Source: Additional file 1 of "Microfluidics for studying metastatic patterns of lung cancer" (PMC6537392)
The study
The authors review microfluidic devices used in lung cancer and nanosafety research. They also show their own chip (GEMNS project, University of Bergen), which has four independent channels. Cells growing in a channel are analysed by cell-substrate electrical impedance using gold microelectrode arrays, with syringe pumps for fluid and a supply of humidified air/CO2.

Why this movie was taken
It illustrates the handling of A549 cells (human lung adenocarcinoma, alveolar basal epithelial line) in this device and accompanies a figure on impedance measurements. It is a single greyscale transmitted-light view with no fluorescent marker visible; no drug or nanoparticle treatment is stated. Black bands with a serpentine pattern cross the top and bottom; the paper does not name them in this movie, though the chip carries gold microelectrodes. The printed clock runs from 00:30 to 47:20 over 282 frames, apparently hours:minutes, so about 10 min per frame (unit not stated). No scale bar is visible. Flow conditions are not stated.

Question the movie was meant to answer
How do A549 cells look and behave over time inside the microfluidic channel?

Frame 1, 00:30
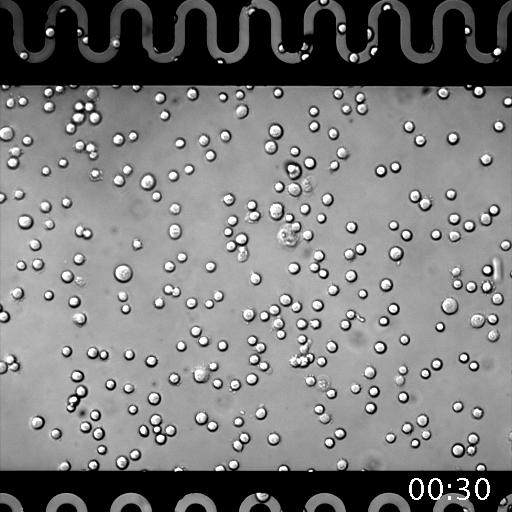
These are A549 cells, a human lung adenocarcinoma line of alveolar epithelial origin, just seeded into a channel of the chip. In ordinary culture, such cells settle, bind matrix proteins adsorbed to the surface through integrins, build focal adhesions and push out actin-driven lamellipodia. They then flatten, crawl, divide and join into an epithelial sheet. Impedance sensing exploits this sequence, because spread cells held close to a gold electrode obstruct current far more than round ones. The opaque bands are probably those electrodes; they hide any cells on top of them, leaving cells visible only in the clear serpentine gaps. The movie asks whether the cells can attach, spread and multiply in this confined channel over about two days.

At this point nearly all cells are still spheres with bright centres and sharp dark rims, the shape that cortical tension gives a detached cell before adhesion pulls it flat. Most lie singly or in pairs and small clusters, at a density far from confluence. Cell diameters vary, probably reflecting cell-cycle stage and ploidy, though some large bodies could be unseparated cells. A few grainy, low-contrast bodies with ragged edges are probably damaged or dying after detachment and loading, although early spreading could explain some of them.

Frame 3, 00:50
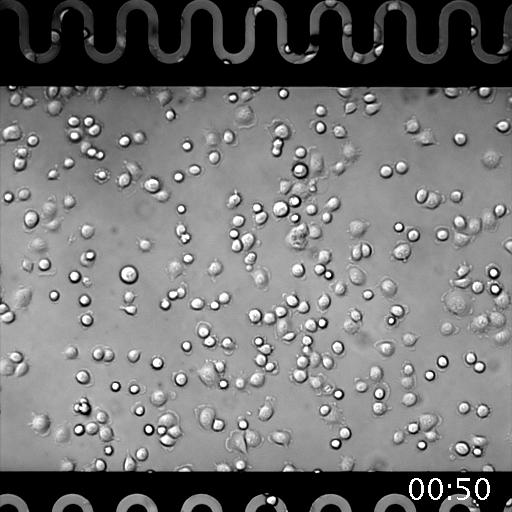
The A549 cells have begun to attach and spread, but not in step. Within 20 minutes many lose their bright centres and dark rims, which means they are thinning against the floor. Some now carry a thin, wavy skirt or short spikes, probably Arp2/3-driven lamellipodia and retraction fibres or filopodia, pushed out as integrin contacts form and cortical tension yields. Cells in the serpentine gaps flatten too, so they also adhere there. Spread and round cells lie side by side, which suggests that cell-to-cell differences, such as integrins surviving detachment or time of contact, set the pace more than location.

Two rounded cells in the upper half appear to divide: each becomes dumbbell-shaped, and one resolves into two touching bodies with blebs on one. This resembles cytokinesis, though a separating doublet is possible.

One large, ragged-edged cell in the lower half is now clearly spreading, so ragged edges alone did not mark damage; the coarsely grainy body near the centre still looks unhealthy.

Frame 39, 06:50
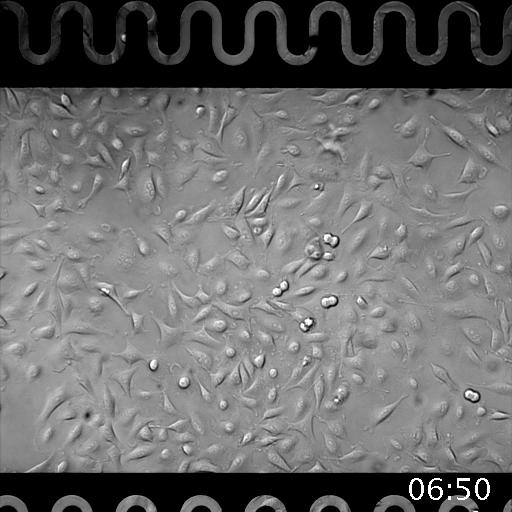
The A549 cells have completed attachment and now crawl and divide. Spreading was fastest in the first hour: by 01:50 most cells were flat and angular, and stragglers, mainly left of centre, followed over the next hours. Many cells are now spindles or triangles with drawn-out tails, a front-rear polarity probably set by Rac-driven protrusion at one end and RhoA-myosin contraction at the other. They change neighbours and remain separated by bare floor, so no sealed sheet exists yet.

The largest sphere, left of centre, divides abnormally. It blebs violently at 01:10 and is three touching round daughters by 01:40, probably from a tripolar spindle. All three flatten by 02:30, then overlap from 03:10, and by 05:00 only one very broad, thin cell with a grainy centre can be made out there. The daughters probably re-fused, although tight overlap is possible; in other human cells, cytokinesis failure after tripolar division yields polyploid cells (PMC13325660).

Several bright, equal-lobed pairs near the centre at 06:50 were spheres 20 minutes earlier, so they are in cytokinesis. One of them, a multilobed body beside the coarsely grainy central cell, is therefore probably a blebbing division. The grainy cell never spread normally, which strengthens the reading that it is damaged.

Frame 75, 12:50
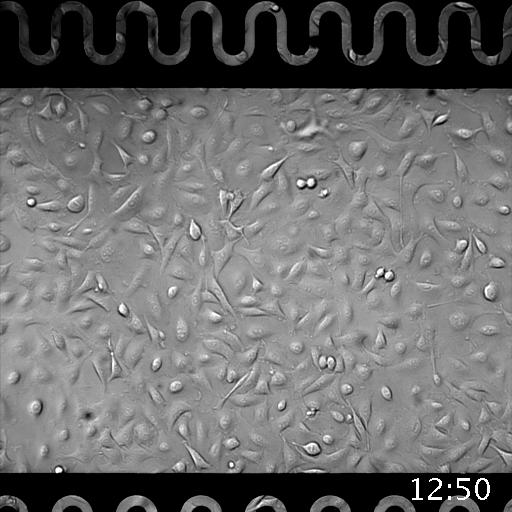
The A549 population is now in steady proliferation, and mitosis is scattered in time and place, as expected of an unsynchronised culture. Round cells and paired daughters appear at different sites each hour and usually flatten within the next. At 12:50 one pair is still two tight spheres, while another lower down is already losing contrast, probably as cortical tension falls and integrin adhesions rebuild.

Between divisions, cells keep exchanging neighbours. Some trail very long, thin tails, probably because rear adhesions release more slowly than the front advances. Bare floor has narrowed through spreading and probably added daughters, but the cells still move individually, without a cohesive sheet. The broad cell left by the three-way division stays on its spot. Brighter, thicker cells also appear in the upper serpentine gaps.

The multilobed body separates into two daughters by 07:10 and loses its brightness by 07:50, which supports blebbing division over apoptosis. The grainy central cell is still there at 08:30 and gone at 08:40, consistent with death and detachment, although its loss was not seen directly. A bright fragment cluster lower down persists for hours, suggesting dead-cell remnants.

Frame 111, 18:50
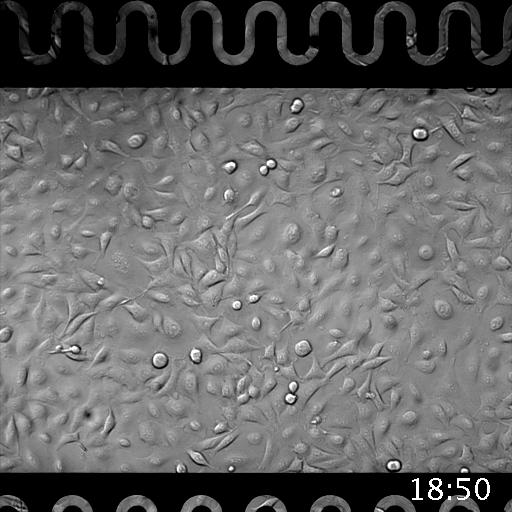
The A549 population keeps dividing and is becoming crowded, with more cells touching over their sides, especially left of centre and in the lower middle. Neighbours still slip past one another, so contacts are probably loose or short-lived. Mitosis continues without synchrony, and entry is quick: in the lower left a large cell is flat at 18:20 and a sphere by 18:40, while its neighbour rounds between 17:50 and 18:00. A bright pair seen at 17:50 left of centre has already flattened among its neighbours. Rounding probably reflects focal-adhesion disassembly and cortical myosin tension, so each division should briefly lower impedance locally.

Motility differs greatly. Spindle cells come and go within an hour, while the very broad, thin cell left of centre, with its grainy middle, barely moves for six hours. It occupies the spot where the three daughters of the early abnormal division seemed to re-fuse, so it is probably polyploid. Its faint outskirts mean that some floor I called bare is probably covered by thin lamella. The lower fragment cluster persists, and a small bright body at left shifts among nearby cells, probably a remnant carried by them. Cell loss looks rare beside division.

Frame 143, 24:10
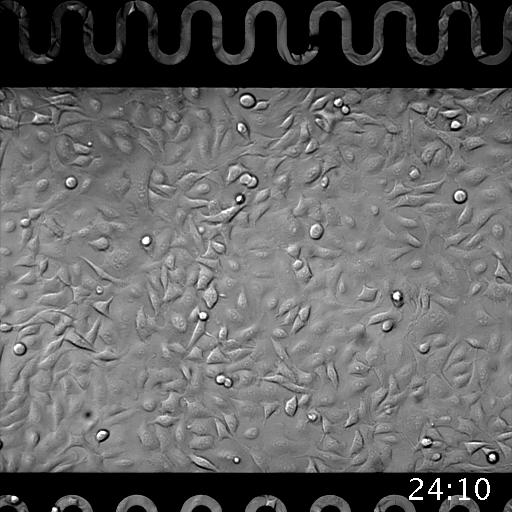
The A549 cells are still cycling and adding to the crowd, and neighbours in the lower left give a clear time course of division. The large sphere and its rounded neighbour both cleave by 19:00, with lobed, blebbing daughters, and have lost their round forms by about 20:10. A nearby cell, round at 20:10, is a pair at 20:50 and flat by 21:10. Rounding, cleavage and re-adhesion together therefore take one to two hours, probably as Cdk1 activity falls, cortical tension relaxes and integrin contacts rebuild. Several cells near the left edge rounded between 21:30 and 23:20, then mostly flattened by 24:10. These clusters may be related cells with similar cycle timing, or chance.

Near the lower right margin, one cell that cleaved by 19:00 stays a compact two-lobed body until 21:10, so its daughters are slow to re-adhere. From 21:30 a second rounded cell touches it, and the resulting pair lasts past 23:00. Delayed spreading plus a new neighbour explains this as well as stalled mitosis or death.

The broad, grainy-centred cell left of centre still holds its place, supporting the polyploid reading. Cells pack more closely on the left and along the upper margin, but neighbours still rearrange, so a cohesive sheet has not formed.

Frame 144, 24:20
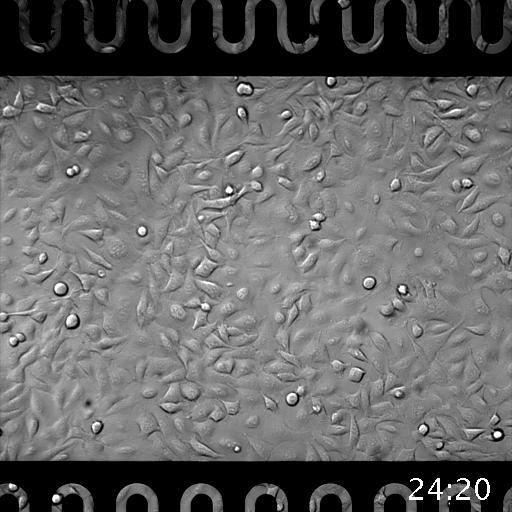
At least five rounded A549 cells complete division in this interval, followed by their sites: the large spheres at the upper margin, upper left, centre, right and lower left edge have each become touching pairs, so chromosome separation and actomyosin-ring cleavage probably both fell within it. The central pair looks blebby, as cortical tension often makes dividing cells. Meanwhile the lower-central pair has lost its bright, round form and fresh spheres stand among flat cells at lower left and right of centre, so entry, division and re-flattening run side by side.

This is too much for ten minutes given the one- to two-hour course seen before. The whole field, electrodes included, also jumps, and the layer has changed as much as it normally does in about 25 to 30 minutes, so recording was probably interrupted; a synchronised burst is less likely.

The small bright sphere left of centre is still round. It rounded at about 23:10 and shrank by 24:00 as a duller body appeared beside it, so it may be one daughter whose sister has already flattened. The teardrop cell at lower left rounded only at about 24:10, so it is probably just entering mitosis. The broad, grainy-centred cell holds its place.

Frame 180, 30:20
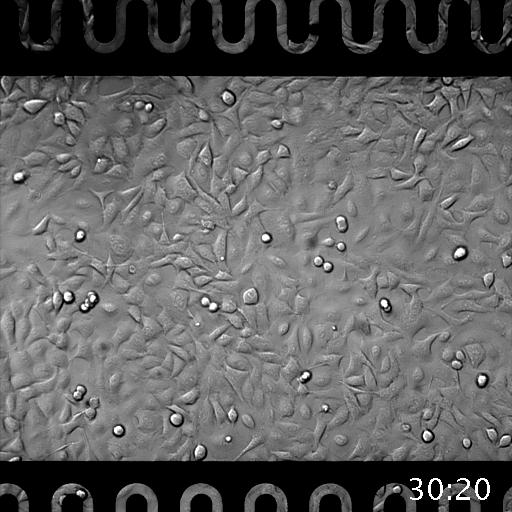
The A549 population is still proliferating as it nears full coverage, and mitoses come in local bursts. In the lower left few cells were round at 26:20, yet by 27:20 many were round or in touching pairs, and rounded cells were still there at 30:20. Neighbouring relatives with similar cycle timing could produce this, as could chance. Many pairs lose their round form within about an hour, consistent with daughters re-adhering.

Some daughters instead stay round for hours. Near the centre a cell cleaves by 26:10; one daughter spreads between 27:40 and 28:10, while its sister is still a sphere at 30:20. Left of centre, a pair formed at 27:10 draws into a single dark-rimmed sphere by 28:30, stacked or re-fused, and persists. Another pair there forms at 27:50 and stays tight until a neighbour seems to round against it at 30:00, giving a multilobed cluster by 30:20. Scarce floor or slow rebuilding of integrin contacts could delay them.

The small sphere left of centre dulls at 26:20, and the lower-left teardrop cell is a spindle by 27:20, so neither looks dead. Flat cells now abut closely, especially at lower left, but spindles still slip between neighbours, so crowding has not visibly stopped migration or division. The broad, grainy-centred cell remains in place.

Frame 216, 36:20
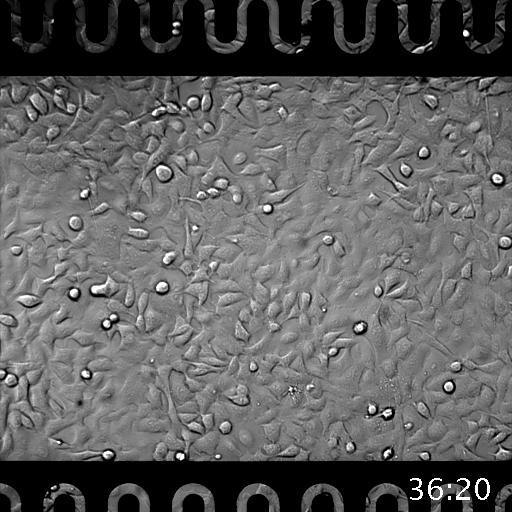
The A549 layer keeps dividing as it closes over the floor, but some cells stay round far longer than mitosis normally takes. Local bursts fill the upper left with rounded cells at 33:20 and 34:20, and at lower right at least four cells cleave between 33:20 and 33:50. By 36:20 most in the upper left are duller, ovoid or angular, as daughters regain adhesion.

In contrast, a sphere left of centre and another near the centre persist through all six hours, drifting only slightly. Both were products of cleavages seen earlier, so arrest in mitosis is unlikely; they are probably daughters that cannot re-spread, perhaps perched on neighbours that leave little floor. The multilobed cluster resolves into a tight pair by 31:20, favouring a rounded neighbour over fragmentation, and a pair stays at that site at 36:20.

At lower right a broad, flat cell contracts within about ten minutes, between 33:10 and 33:20, into a ball covered in blebs. Dark-rimmed bodies and scattered granules remain beside it by 36:20. Abrupt contraction, blebbing and fragmentation fit apoptosis, though no death marker is present. Death is therefore less rare than I suggested, though division still appears to dominate.

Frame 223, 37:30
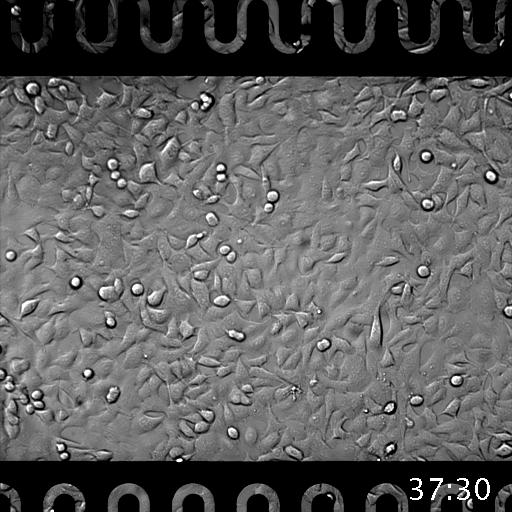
The A549 cells keep cycling, and here single divisions can be followed from start to finish. Left of centre, a spindle cell beside the broad, grainy-centred cell draws in and is spherical by 36:40. It has become a touching pair by 37:00, and its daughters have largely flattened by 37:30. This division takes about an hour, the short end of the range seen before. A round cell nearby pinches at 36:30 and loses its relief by 36:50. Above them, another cell rounds and cleaves beside a rounded neighbour, giving three spheres in a row.

Not every round cell divides. Two large spheres left of centre become angular or teardrop-shaped by 37:10 with no cleavage at any ten-minute step. They may have left mitosis without cytokinesis, which could make polyploid cells, or simply contracted and re-spread, so death is less likely for them.

The central sphere persists beside a second rounded cell. At the upper margin a flat, ovoid cell rounds by 36:40, stays smooth until 37:10 and erupts into lobes at 37:20. Rounding first and blebbing afterwards suits a troubled division, with apoptosis as the alternative.

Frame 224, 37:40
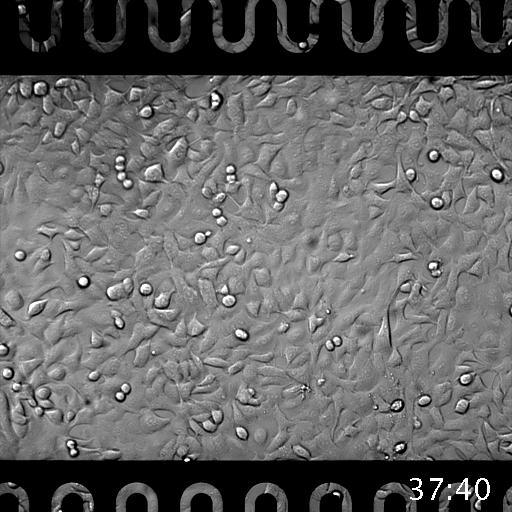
Several A549 cells pass through cytokinesis in this interval. The upper sphere of the three in a row left of centre cleaves, making a line of four. A rounded cell just below the bright pair to its right becomes two, as do cells at lower left and right of the lower centre; another right of centre has pinched. Meanwhile new cells round up: a spindle at upper right becomes compact, probably through adhesion loss and cortical myosin tension. Left of centre, the tight pair that cleaved at 27:50 has largely flattened, so its daughters re-adhere only after nearly ten hours.

The whole field, electrodes included, shifts, but the layer changes no more than in any other ten-minute step. Here several unrelated cells really do cleave within about ten minutes, as a large cycling population should.

Two spheres left of centre do not cleave. One has stayed round since its own division hours ago, and the other rounded only at 37:20, so neither need be arrested. The lobed cluster at the upper margin is now a compact, two-part body, which leans toward blebbing division without excluding apoptosis. At lower right, a dark-rimmed, increasingly grainy body among scattered granules is probably dying.

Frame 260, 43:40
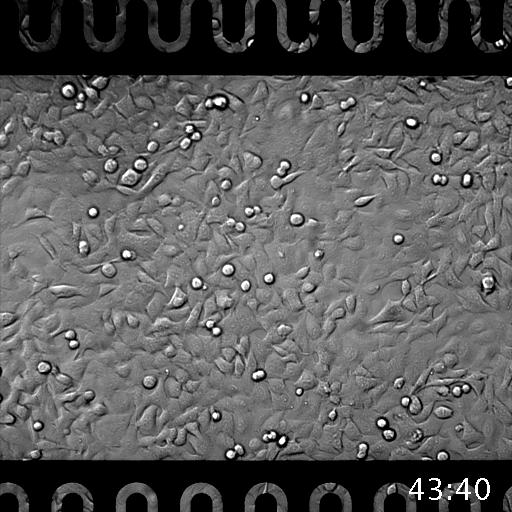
The A549 layer now covers nearly all visible floor, yet it still divides. Left of centre, the row of four rounded cells is intact at 38:40 and has lost its round forms by 39:40, consistent with daughters re-adhering even in a crowd. Beside it, a large cell rounds up by 39:00, stays compact until about 40:40, then re-spreads into a triangle by 41:40 with no cleavage at twenty-minute intervals. That could be failed mitosis or simple contraction. Three rounded cells occupy this area at 43:40, probably a new local burst.

Long-lived rounded cells also accumulate, and two can be traced to division. Left of centre, a cell cleaves at 39:30; one daughter flattens by 40:30 while its sister stays a sphere to 43:40. At the broad, grainy-centred cell another cleaves at 43:00, and by 43:40 only one daughter is still bright. These spheres are therefore daughters that have not re-spread, rather than cells held in mitosis.

The two-part body at the upper margin is one smooth body again by 38:00 and remains bright for six hours, pinching again near 40:10 without lasting separation, so failed cytokinesis fits best. A ragged, dark-rimmed cell near the right edge and a grainy body at lower right are probably dying, so loss grows alongside division.

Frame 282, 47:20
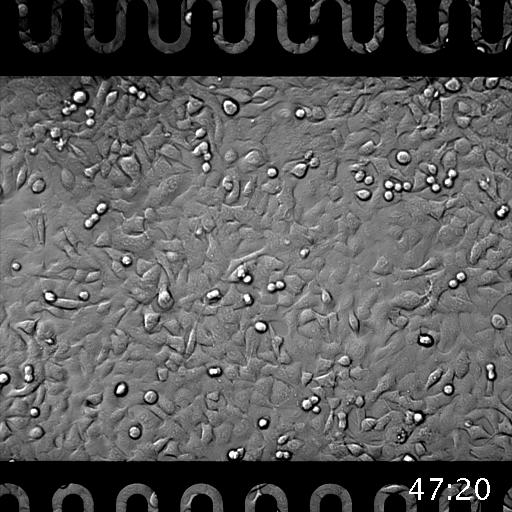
The A549 layer, nearly confluent, still cycles in local bursts at the end of the recording. Of the three rounded cells left of centre, the two spheres have become pairs by 44:30, and their daughters have mostly flattened by 45:30, so crowding has not stopped re-adhesion. A larger cluster of paired daughters stands right of centre at 47:20, suggesting neighbours with similar cycle timing.

Two spheres left of centre, each one daughter of an earlier division, never re-spread. One has stayed round for about eight hours; a neighbour rounds beside it and cleaves at 46:10, leaving three in a row. The other stays at the broad, grainy-centred cell, probably perched on it with little floor to grip.

Death continues as well. Toward the lower right, a flat cell erupts into granular blebs at 44:30 and is a small blebbing ball ten minutes later, as apoptosis would produce, though violent contraction without death is possible. The lower-right grainy body stays fragmented, probably dead. The cell at the upper margin becomes one smooth, ovoid body, supporting failed cytokinesis. Overall, the cells attached, migrated and proliferated for two days, without visible growth arrest.

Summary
A549 cells settle, adhere, crawl and divide, and together these steps turn a suspension into a near-continuous layer. At 00:30 nearly all were spheres. By 00:50 many were spreading and by 01:50 most were flat, probably as integrin adhesions and actin protrusions overcame cortical tension. The largest sphere divided three ways at 01:10 to 01:40, and its daughters apparently re-fused into one broad, thin cell by 05:00. By 06:50 polarised spindles and triangles were migrating individually and dividing. Mitosis was scattered at 12:50, and crowding was clear by 18:50. Each division briefly reverses spreading: a cell rounds, cleaves, and its daughters re-flatten, over about one to two hours. One cell left of centre was round at 36:40, a pair by 37:00 and largely flat by 37:30. Local bursts of mitosis appeared at 27:20, 33:20 and 47:20. By 43:40 cells covered nearly all visible floor, yet pairs still formed at 47:20, and compact, bright cells were roughly three times as numerous as at 18:50. Some daughters stayed round for hours after dividing, and a few cells blebbed and broke up. The field jump at 24:20 probably marks an interruption of about 15 to 20 minutes beyond the clock; the shift at 37:40 does not.

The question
The movie answers the question clearly for shape and general behaviour, and partly for health and device function. The cells attach and flatten (00:30 to 01:50), migrate (06:50 to 18:50), divide (36:40 to 37:30) and nearly cover the floor (43:40 to 47:20), so the channel supports growth for about two days by the clock. Rates of growth and death were not measured, and crowding makes individuals hard to follow. Without a culture-dish control, the movie cannot show whether confinement, flow or the chip alters behaviour. It also gives no impedance values, and the opaque bands, probably electrodes, hide most of the cells that would produce that signal.

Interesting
1. Neighbouring cells divide together, most clearly right of centre at 47:20. They may be sisters or cousins with inherited cycle timing, or respond to local conditions; chance also produces clusters. Moderately sure of the clustering, unsure of the cause. Lineage tracking with a FUCCI cycle reporter, compared against randomised positions, would test it.

2. Some daughters stay round for hours after cleavage, while a sister may spread within an hour or two. Near the centre a cell cleaved by 26:10 and one daughter was still a sphere at 37:00; left of centre another cleaved at 39:30 and one daughter was round at 47:20. Mitotic arrest does not explain these cells. Perching on neighbours, scarce floor or weak re-adhesion could. Fairly sure of the origin, unsure of the cause. H2B-GFP, z-stacks and a paxillin reporter would separate these.

3. Abnormal division may create large, possibly polyploid cells. The three-way division at 01:10 to 01:40 leads to one broad, grainy-centred cell that holds its place for many hours, large round cells re-spread without cleavage (36:30 to 37:10), and a furrow at the upper margin appears to regress (37:40 to 38:00). Sure of the three daughters, moderately sure of re-fusion. A membrane label, nuclear counts and DNA content would test it; senescence-associated β-galactosidase would show whether such cells stop cycling.

